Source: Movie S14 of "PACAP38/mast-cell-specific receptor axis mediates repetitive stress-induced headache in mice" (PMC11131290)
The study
The authors ask whether the neuropeptide PACAP38 and the mast-cell receptor MrgprB2 play a part in stress-related headache behaviour in male mice. They use repeated restraint stress or injection of PACAP38 into the dura, in wild-type and MrgprB2-deficient mice.

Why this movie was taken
It belongs to a set recording trigeminal ganglion (TG) neurons in live, anaesthetised mice, here most likely a wild-type mouse imaged 3 h after dural PACAP38. The intact TG is exposed through a cranial window. Pirt-GCaMP3 (green, brighter when calcium rises) is expressed in almost all primary sensory neurons. A 0.4 g von Frey filament is applied to the V1 (ophthalmic) facial region after baseline imaging. Single panel, 200 frames; the exact frame interval, stimulus frame and scale are not given.

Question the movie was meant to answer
Which TG neurons, if any, change calcium signal around the facial touch, and how many, where and when?

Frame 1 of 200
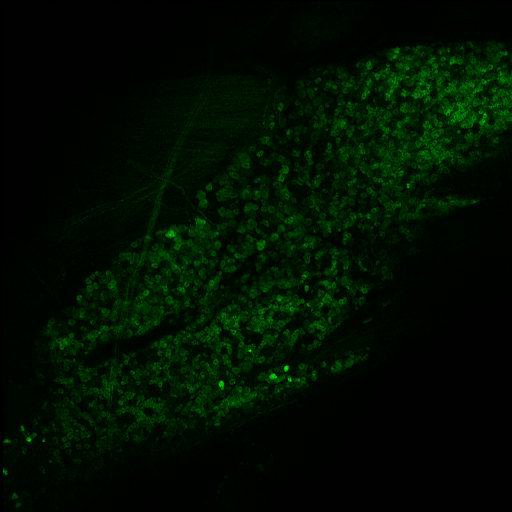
The trigeminal ganglion holds the cell bodies of sensory neurons that innervate the face and the dura. Each is pseudounipolar: one axon branch runs to skin or meninges, the other to the brainstem, so a spike from the periphery can invade the soma on its way in. Spikes open voltage-gated calcium channels there, and GCaMP3 brightens as calcium enters. The study asks whether dural PACAP38 excites or sensitises these neurons; in other work meningeal mast-cell MrgprB2 contributes to PACAP-induced facial hypersensitivity [PMC10387048]. A 15-frame clip of this same ganglion is labelled when the 0.4 g filament is applied. This longer recording carries no such label, so it probably follows spontaneous firing, not a touch.

At this opening moment most neurons look quiet: hundreds of packed somata glow dimly, many as rings because GCaMP3 is largely kept out of the nucleus. Faint parallel axon bundles run beside the ganglion, and cell-poor gaps among the somata probably hold fibres or vessels. A few somata stand out, mainly a small cluster along one long margin, with others on the opposite margin and at one tip. They may be spontaneously active, calcium-loaded by injury, or simply rich in indicator; one frame cannot say. The denser glow at the other end could equally reflect cell packing or focus.

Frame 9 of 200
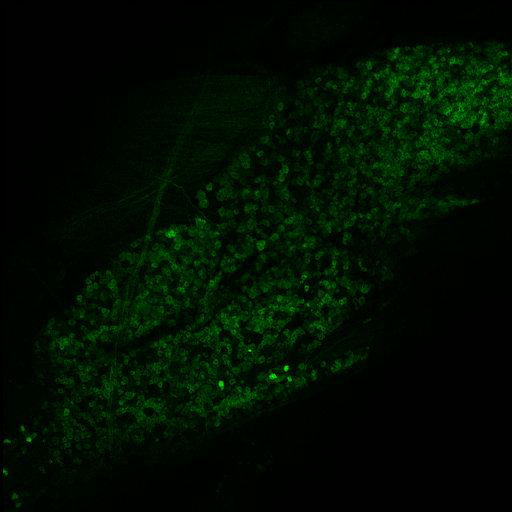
Single neurons are already firing on their own, at scattered places and times, while no group brightens together. The clearest is a soma in the cell field between the bright marginal cluster and the ganglion's tip. Its GCaMP3 signal roughly triples by frames 3 to 4 and is back at the level of its neighbours by about frame 7. That course fits a short burst, with calcium entering through voltage-gated channels and then being pumped out or buffered. The cells around it do not brighten with it, so focus movement is an unlikely cause.

Other somata flash more briefly, most for one frame: several in the densely packed end, at frames 3, 4 and 8, and two at the tip, at 2 and 6. About a dozen places are active at least once in these nine frames. Independent spontaneous firing explains such scatter better than input from one patch of skin.

The bright marginal neurons, by contrast, stay bright throughout. This makes an isolated brief burst an unlikely explanation for them and favours sustained high calcium, from ongoing firing or damage, or simply high GCaMP3 content. The slight dimming elsewhere and the partly closed cell-poor gap look like a focus shift or bleaching, not falling calcium.

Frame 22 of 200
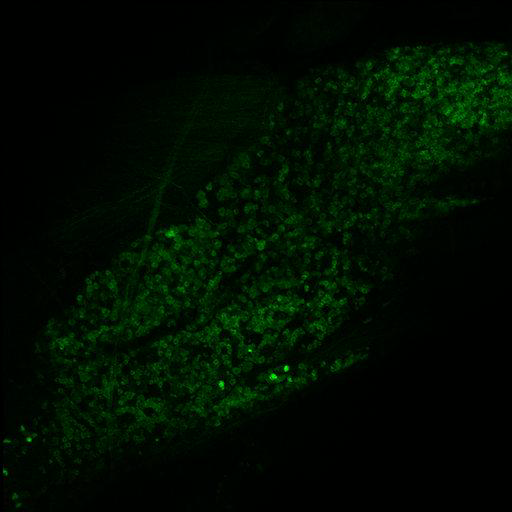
The ganglion continues to show sparse spontaneous firing in single cells, with no group brightening together. In the field toward the tip, a compact body beside the thin fibre bundle brightens at frames 11 to 14, and another beside a small cell-free space at 12 to 16. Each lasts several frames in a fixed place, so these are real calcium rises, probably in small neurons or in parts of neurons caught in the plane. One soma in the densely packed end brightens at 14 to 15.

Two stronger flashes follow. A soma beside the long cell-poor gap doubles its signal at frame 19 and has largely recovered one frame later. A soma in the densely packed end more than doubles at 21 and is almost back at rest by 22; the same cell flashed weakly at frame 4.

Their separate times and places fit independent firing in unrelated neurons. Whether dural PACAP38 raises this background cannot be judged without a control recording.

The bright marginal neurons stay bright while these others come and go, again favouring sustained calcium or high indicator content. The slight dimming elsewhere fits focus drift or bleaching, not a fall in calcium.

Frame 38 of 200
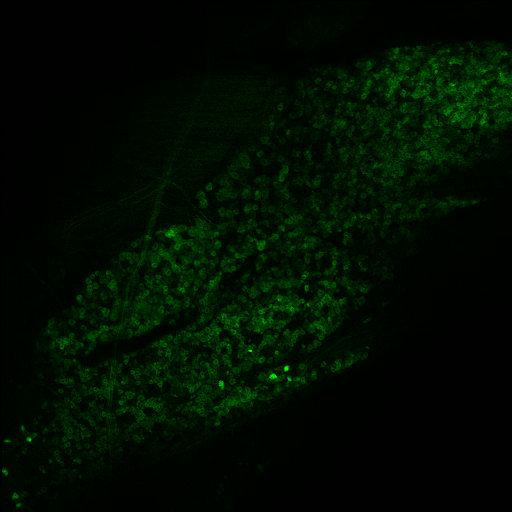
One neuron in the densely packed end has entered a period of repeated bursting. The cell that flashed at frame 21 is bright again at 24 to 25, 27, 30, 32 to 33 and 35. It falls to or near its resting level between flashes, fully so at 26. This rules against one large calcium load cleared slowly: the cell is probably firing separate short bursts and clearing calcium within about one frame each time. By 38 it is close to rest.

Other neurons fire more briefly. A second soma close to it brightens at 29 to 30, a soma across the long cell-poor gap doubles at 24 to 25, and the compact body beside the thin fibre bundle brightens again at 23 and 25. A small cell at the tip flickers on and off between 27 and 36.

These cells lie far apart and keep separate rhythms, so a shared touch input is unlikely. Their neighbours do not flicker with them, so tissue movement is not the cause, although the cell-poor gap does narrow and reopen as the ganglion shifts. The bright marginal cluster holds steady.

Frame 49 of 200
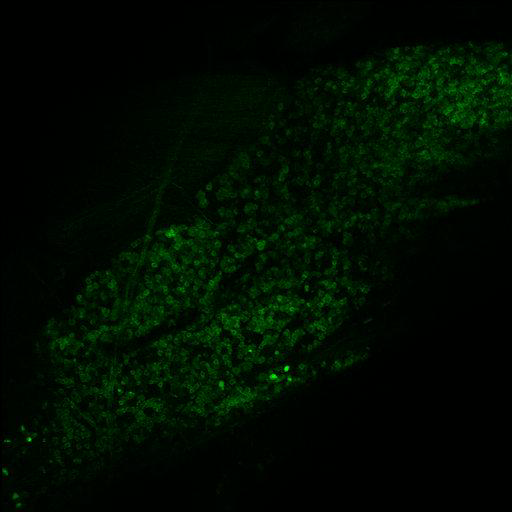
Two neighbouring cells fire one after the other, but both have fired before at separate times. In the field crossed by the thin fibre bundle, one soma brightens from frame 43, peaks at 45 and is fading by 47. It is the same soma that burst at frames 3 to 4. As it fades, the compact body beside the bundle lights up at 47 and is still raised at 49. That cell was active at 11 to 14 and 23 to 25 without this neighbour.

Their closeness in time here therefore looks like two spontaneously active cells overlapping by chance. Nearby receptive fields or coupling through satellite glia, both possible in principle, would predict that they fire together more regularly.

Elsewhere the repeatedly bursting neuron of the densely packed end is bright at 39 to 40 and then falls silent. A ring-shaped soma across the long cell-poor gap flashes for the single frame 39, and one at the tip at 42. The gap narrows again, but surrounding rings do not brighten with the active cells, so tissue movement is an unlikely cause. The marginal cluster stays bright.

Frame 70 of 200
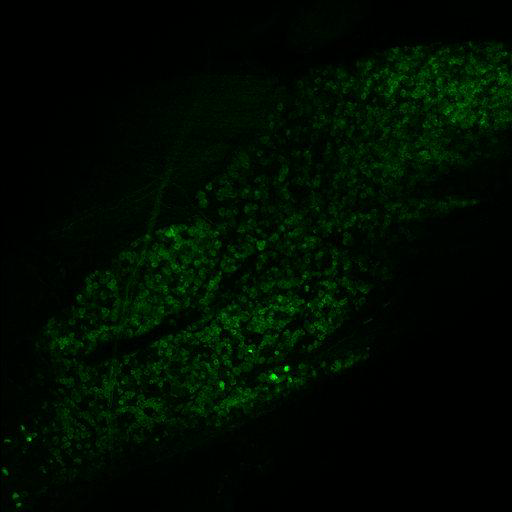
Firing now appears in more places at once, though still without a shared onset. The compact body beside the thin fibre bundle peaks at frame 50, quietens by 53 and fires again at 54 to 55 and 57. The one beside the small cell-free space flashes at 50, 52 and 55. A small body touching a larger soma by the cell-poor gap almost triples at 50 to 52, while the larger soma does not change; it could be a small neuron or the stem of an axon. Across the gap, one ring-shaped soma doubles at 52 to 53, and another nearby doubles at 56 to 57. Small cells at the tip flash over the same period.

Up to five cells are active in one frame around 57, which is about what independently firing cells would produce by chance. Most clear their calcium within one to three frames, as expected after short bursts of spikes.

From frame 61 activity is sparser and moves mainly to the densely packed end. The neuron that burst repeatedly earlier flashes alone at 62 and more weakly at 67, and two others fire once each at 61 and 66. The marginal cluster remains bright throughout.

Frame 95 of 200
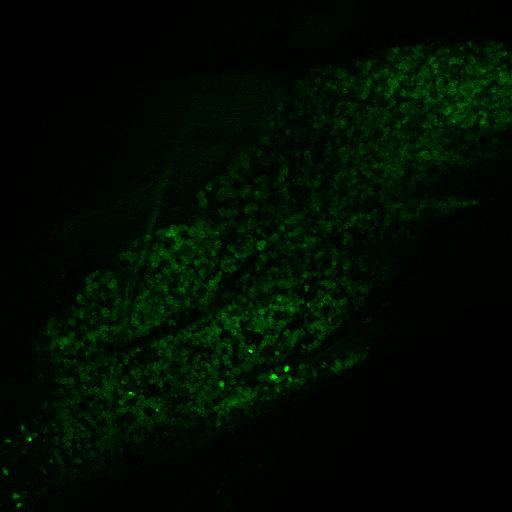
The ganglion passes through a quieter stretch and then picks up again, with neurons that have fired before. Until frame 86 only a few cells flash, chiefly two in the densely packed end, at 72 and at 73 to 77, and the compact body beside the thin fibre bundle, weakly at 80 to 81.

At 87 to 89 the soma beside the long cell-poor gap is bright again, for the first time since frame 19, and it is back near rest by 90. Two cells of the densely packed end also fire between 88 and 92. From 91 to 92 the soma near the fibre bundle switches on, more than doubles by 93 and is still bright at 95; this is its third bout, after frames 3 to 6 and 43 to 47. The compact body beside the small cell-free space fires at 92 to 93 and again at 95.

These cells light in no fixed order. They look like a limited set of neurons that fire intermittently, each at its own pace, among a large silent majority. Ongoing depolarisation of individual cells is a possible cause; nothing here points to one skin stimulus. The marginal cluster remains steadily bright.

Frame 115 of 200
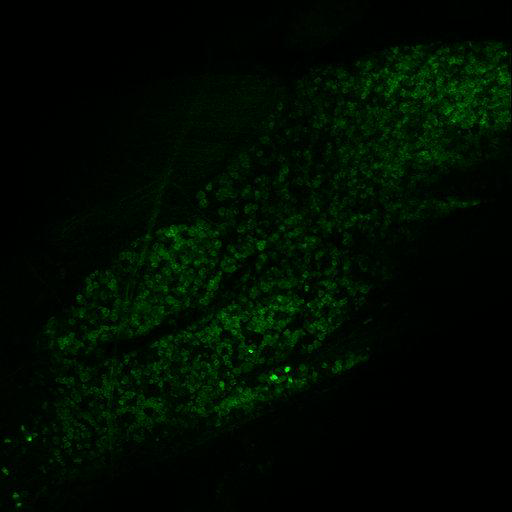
The neuron near the thin fibre bundle ends its burst: it is bright through frame 97, faint at 98 and at rest by about 101. Six frames of raised calcium suggest longer firing than the usual single-frame flash.

Isolated firing continues elsewhere. One soma across the long cell-poor gap and one in the densely packed end brighten at frame 100. The compact body beside the fibre bundle more than doubles at 107 and fires more weakly at 110, another soma across the gap brightens at 109, and one in the densely packed end at 111. Each lasts about one frame and recruits no neighbours.

At frame 105 much of the ganglion brightens in a single step, by about a tenth in the densely packed end and the middle. A small soma beside the brightest marginal pair jumps in the same frame. A simultaneous step that persists, without the fast decay of the single-cell flashes, points to tissue or focus moving, not to firing. Another bright soma nearby goes on fading slowly, as it has since early in the recording; that course is separate from the step and could be falling calcium or gradual loss of focus. The brightest pair holds steady.

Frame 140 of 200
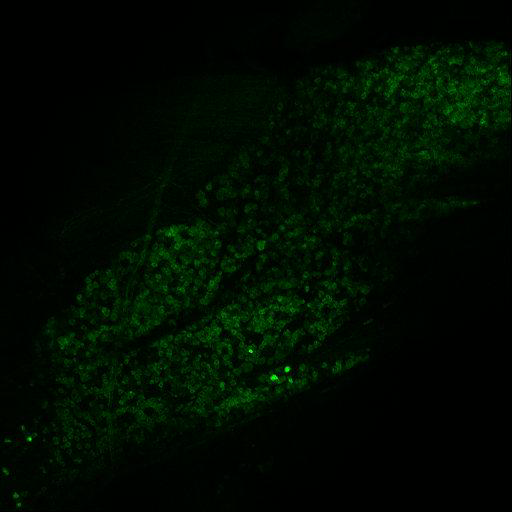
Spontaneous firing is brisk again, spread over a dozen or more cells with no common onset. In the densely packed end, the neuron that burst repeatedly around frames 21 to 40 resumes. It is bright at 119 to 120, flickers at 124 to 126, and fires again and again from 133 to 139, falling toward rest between flashes. A long pause between two such periods suggests a cell whose excitability slowly waxes and wanes.

Across the long cell-poor gap, one ring-shaped soma triples for the single frame 126 and flashes again at 138. A neighbour doubles at 125 and 133, and a third at 137. Near the tip, the soma by the fibre bundle fires at 128 to 130 and more weakly at 133, and the compact body beside the small cell-free space at 126 to 128. The small body touching the larger soma by the gap brightens at 131 to 132.

Several of these flashes fill a whole ringed soma and most recur at places active before, so detector noise or passing bodies are poor explanations. No more than five cells coincide in one frame, so there is still no volley. The marginal cluster stays bright.

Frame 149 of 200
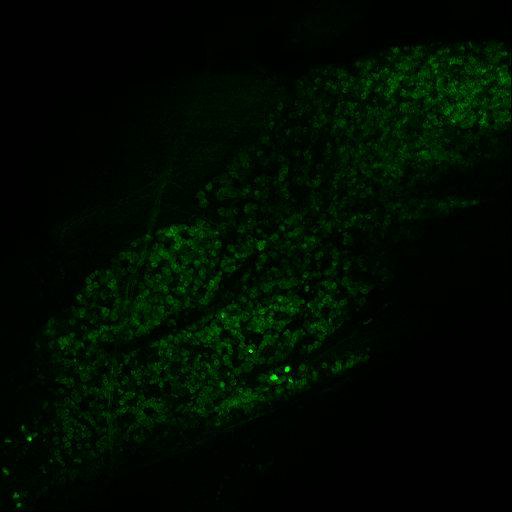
The ganglion keeps its background of single-cell firing, with no coordinated rise. At frame 149 the soma beside the long cell-poor gap, on the side facing the marginal cells, brightens by about half, having been at rest in the frames before. It last fired at 87 to 89 and before that at 19, so this is another short, infrequent burst in the same neuron. Its neighbours do not join.

In the densely packed end, the repeatedly bursting neuron flashes at 141 to 142, 145 and 147 and is at rest by 149. Its return to exactly the same place, with no matching change in the cells around it, identifies it as one intermittently firing neuron and not noise or a structure moving through focus. A ring-shaped soma across the gap fires weakly at 148.

The marginal cluster, and the compact bright body in the cell field beside it, hold the level they have had for many frames. Both are long-lasting signals, separate from these brief flashes.

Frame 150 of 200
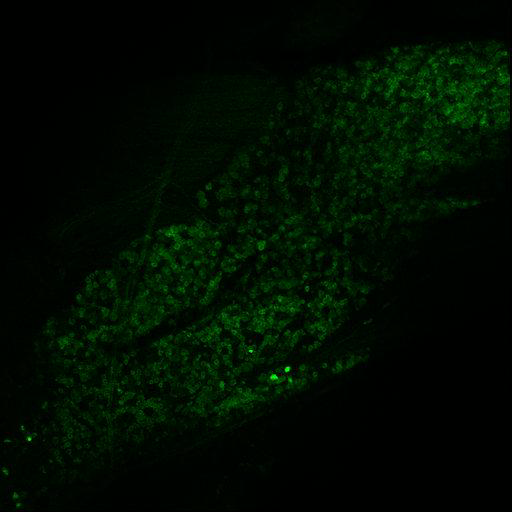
The ganglion shows no coordinated firing across this single-frame step. The soma beside the long cell-poor gap that brightened at 149 is already back at rest, so its calcium rose and cleared within about one frame, as after a short burst. The compact body beside the thin fibre bundle has begun to brighten, and one cell in the densely packed end flashes; both have fired before.

The separate compact body near the marginal cluster is unchanged: it was bright from the start and is not a newly active neuron.

Many somata in the densely packed end and the middle of the ganglion look brighter, by roughly a tenth in the densely packed end, and fibres outside the ganglion brighten too. The field near the marginal cluster does not change. A one-sided step that includes fibres points to tissue or focus shifting, not to calcium entering many neurons at once. The marginal cluster stays bright.

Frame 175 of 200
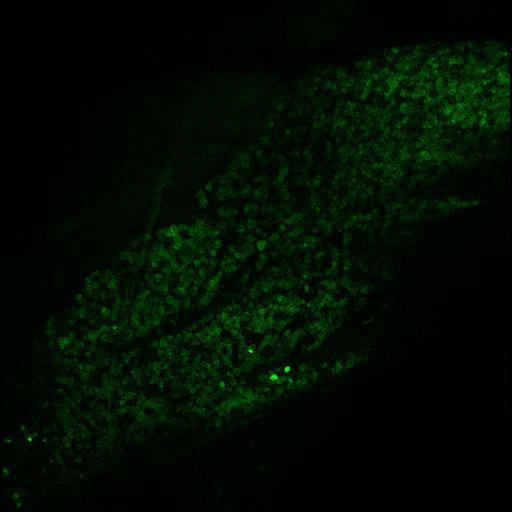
The ganglion continues to fire cell by cell, with no group joining in. In the densely packed end, a soma that fired at frames 29 to 30 doubles again at 154 to 155, and another at 166 and 168. Across the long cell-poor gap, a ring-shaped soma more than doubles for frame 162, and another brightens at 172. The small body touching the larger soma by the gap fires at 165 to 166, and the compact body beside the small cell-free space at 167 to 169. A spot near the gap's end flashes at 175. Almost all of these places have been active before, so the signals are best read as repeated firing by the same neurons.

The neuron of the densely packed end that burst repeatedly up to 147 is now silent. Its neighbours keep flashing, so the silence is probably its own and not a loss of the whole plane.

The compact body near the marginal cluster stays bright, as it has since the first frame. It is therefore a cell with sustained high calcium, or an indicator-rich or autofluorescent body, and none of its neighbours follows it.

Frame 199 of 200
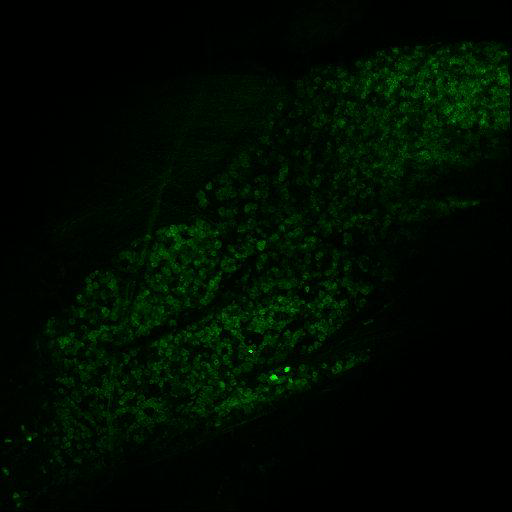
The ganglion ends as it began, with familiar neurons firing singly. The soma near the thin fibre bundle fires at frames 186 to 189, and the compact body beside the bundle at 193 to 196. Each lasts about four frames, and they do not overlap, again suggesting that these two neighbours fire independently. Across the long cell-poor gap a ring-shaped soma brightens at 181. In the densely packed end one cell fires strongly at 182 and another doubles at 197 to 198. The small body touching the larger soma by the gap fires at 191, its fourth bout, without any change in that soma.

The neuron that burst repeatedly in two earlier periods has stayed silent since 147.

The compact body near the marginal cluster and the brightest marginal pair persist. The soma on the cluster's other side that faded through the recording has levelled off at about half its first brightness. Its calcium may have fallen toward rest, though slow focal drift could do the same.

No volley appears at any point. Activity has been brief, mostly single-cell and recurrent at the same places, which is the pattern of spontaneous firing.

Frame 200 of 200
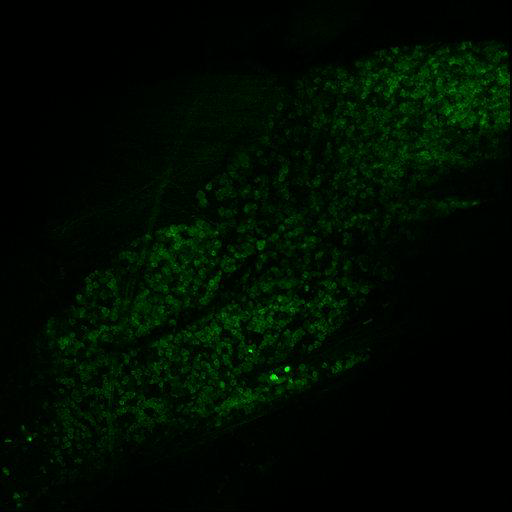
The ganglion does not visibly change its activity over this last single-frame step: no soma clearly switches on, and no group of neurons brightens together. The cell of the densely packed end that fired at 197 to 198 is back at rest. Small changes in texture there and elsewhere are no larger than between other successive frames, so slight movement or noise explains them better than calcium entering many neurons.

The bright marginal pair and the compact body near it persist, as do the bright cells at the tip. Their steadiness to the end still fits sustained calcium or high indicator content.

The recording therefore closes without a visible late volley. That says little about the response to touch, since no filament is marked in this recording, and weak or out-of-plane activity could go undetected.

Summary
The trigeminal ganglion holds the cell bodies of facial and dural sensory neurons. Spikes invading the soma open calcium channels, and GCaMP3 reports the calcium that enters. Here most of the hundreds of visible neurons stayed dim, while a limited set fired spontaneously and repeatedly from beginning to end. About 46 places brightened in about 150 separate bouts; the count runs from about 80 to 170 with a stricter or looser cutoff. Some 29 places fired more than once. Most bouts lasted a single frame and nearly nine in ten lasted three or fewer. One neuron in the densely packed end burst repeatedly at frames 21–40 and again at 119–147, with isolated flashes at 62 and 67, then fell silent. Others fired at long intervals, such as the soma beside the long cell-poor gap at 19, 87–89 and 149.

Never more than five cells were bright in one frame, about what independent firing would give by chance. A marginal pair, a compact body near it and some tip cells stayed bright throughout. Step-like brightening at frames 105 and 150 across much of the ganglion reflects tissue or focus shift, not firing.

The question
This movie probably does not contain the touch. A separate 15-frame clip of the same ganglion is labelled for the 0.4 g filament in frames 5–6; this 200-frame recording, like two others of its length, has no label. It most likely records spontaneous activity. It shows which visible neurons fire, where and when, but it cannot show which respond to touch. No volley occurs at any point. In the labelled clip, too, no group of neurons brightened with the filament, while several of the same cells flashed at other times.

The two neighbours active around frames 43–57 are not a good candidate for a touch response. One also fired at 3–6, 92–97, 128–130 and 186–189, the other at 11–14, 23–25, 107 and 193–196, and their bouts were no closer together than chance.

Spontaneous activity was rare in adult trigeminal explants, under 2% of neurons in five minutes [PMC9522796], and in two in vivo GCaMP3 studies, 0.13–0.19% [PMC11017743]. Differences in preparation, anaesthesia and sampling rate prevent direct comparison. Whether PACAP38 raised firing here cannot be judged without a recording known to be a matched control.

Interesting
1. One neuron alternated between roughly 20–30 frames of repeated bursting and long silence. Its surroundings did not flicker with it, so confidence that this is neuronal firing is high. The cause is unknown: slow swings in membrane excitability, or intermittent input from its peripheral ending, are both possible. Applying lidocaine to the peripheral nerve, which silenced spontaneous firing in other work [PMC11017743], would show whether it arises in the periphery.

2. Two long-bright somata, one near the marginal cluster and one on the opposite margin, faded steadily to about half and three-fifths of their first brightness, while the brightest marginal pair did not. Confidence is high that they dim, low that calcium is the cause, because focus drifts. Volumetric imaging with a calcium-insensitive reference would test this.

3. The marginal pair, the compact body and several tip cells remained bright throughout. They could be injured or continuously firing neurons, cells with high GCaMP3 content, or autofluorescent non-neuronal cells. Confidence in persistence is high, in identity low. Nerve block, spectral imaging and later staining for the injury marker ATF3 and for neuronal or macrophage markers could separate these.

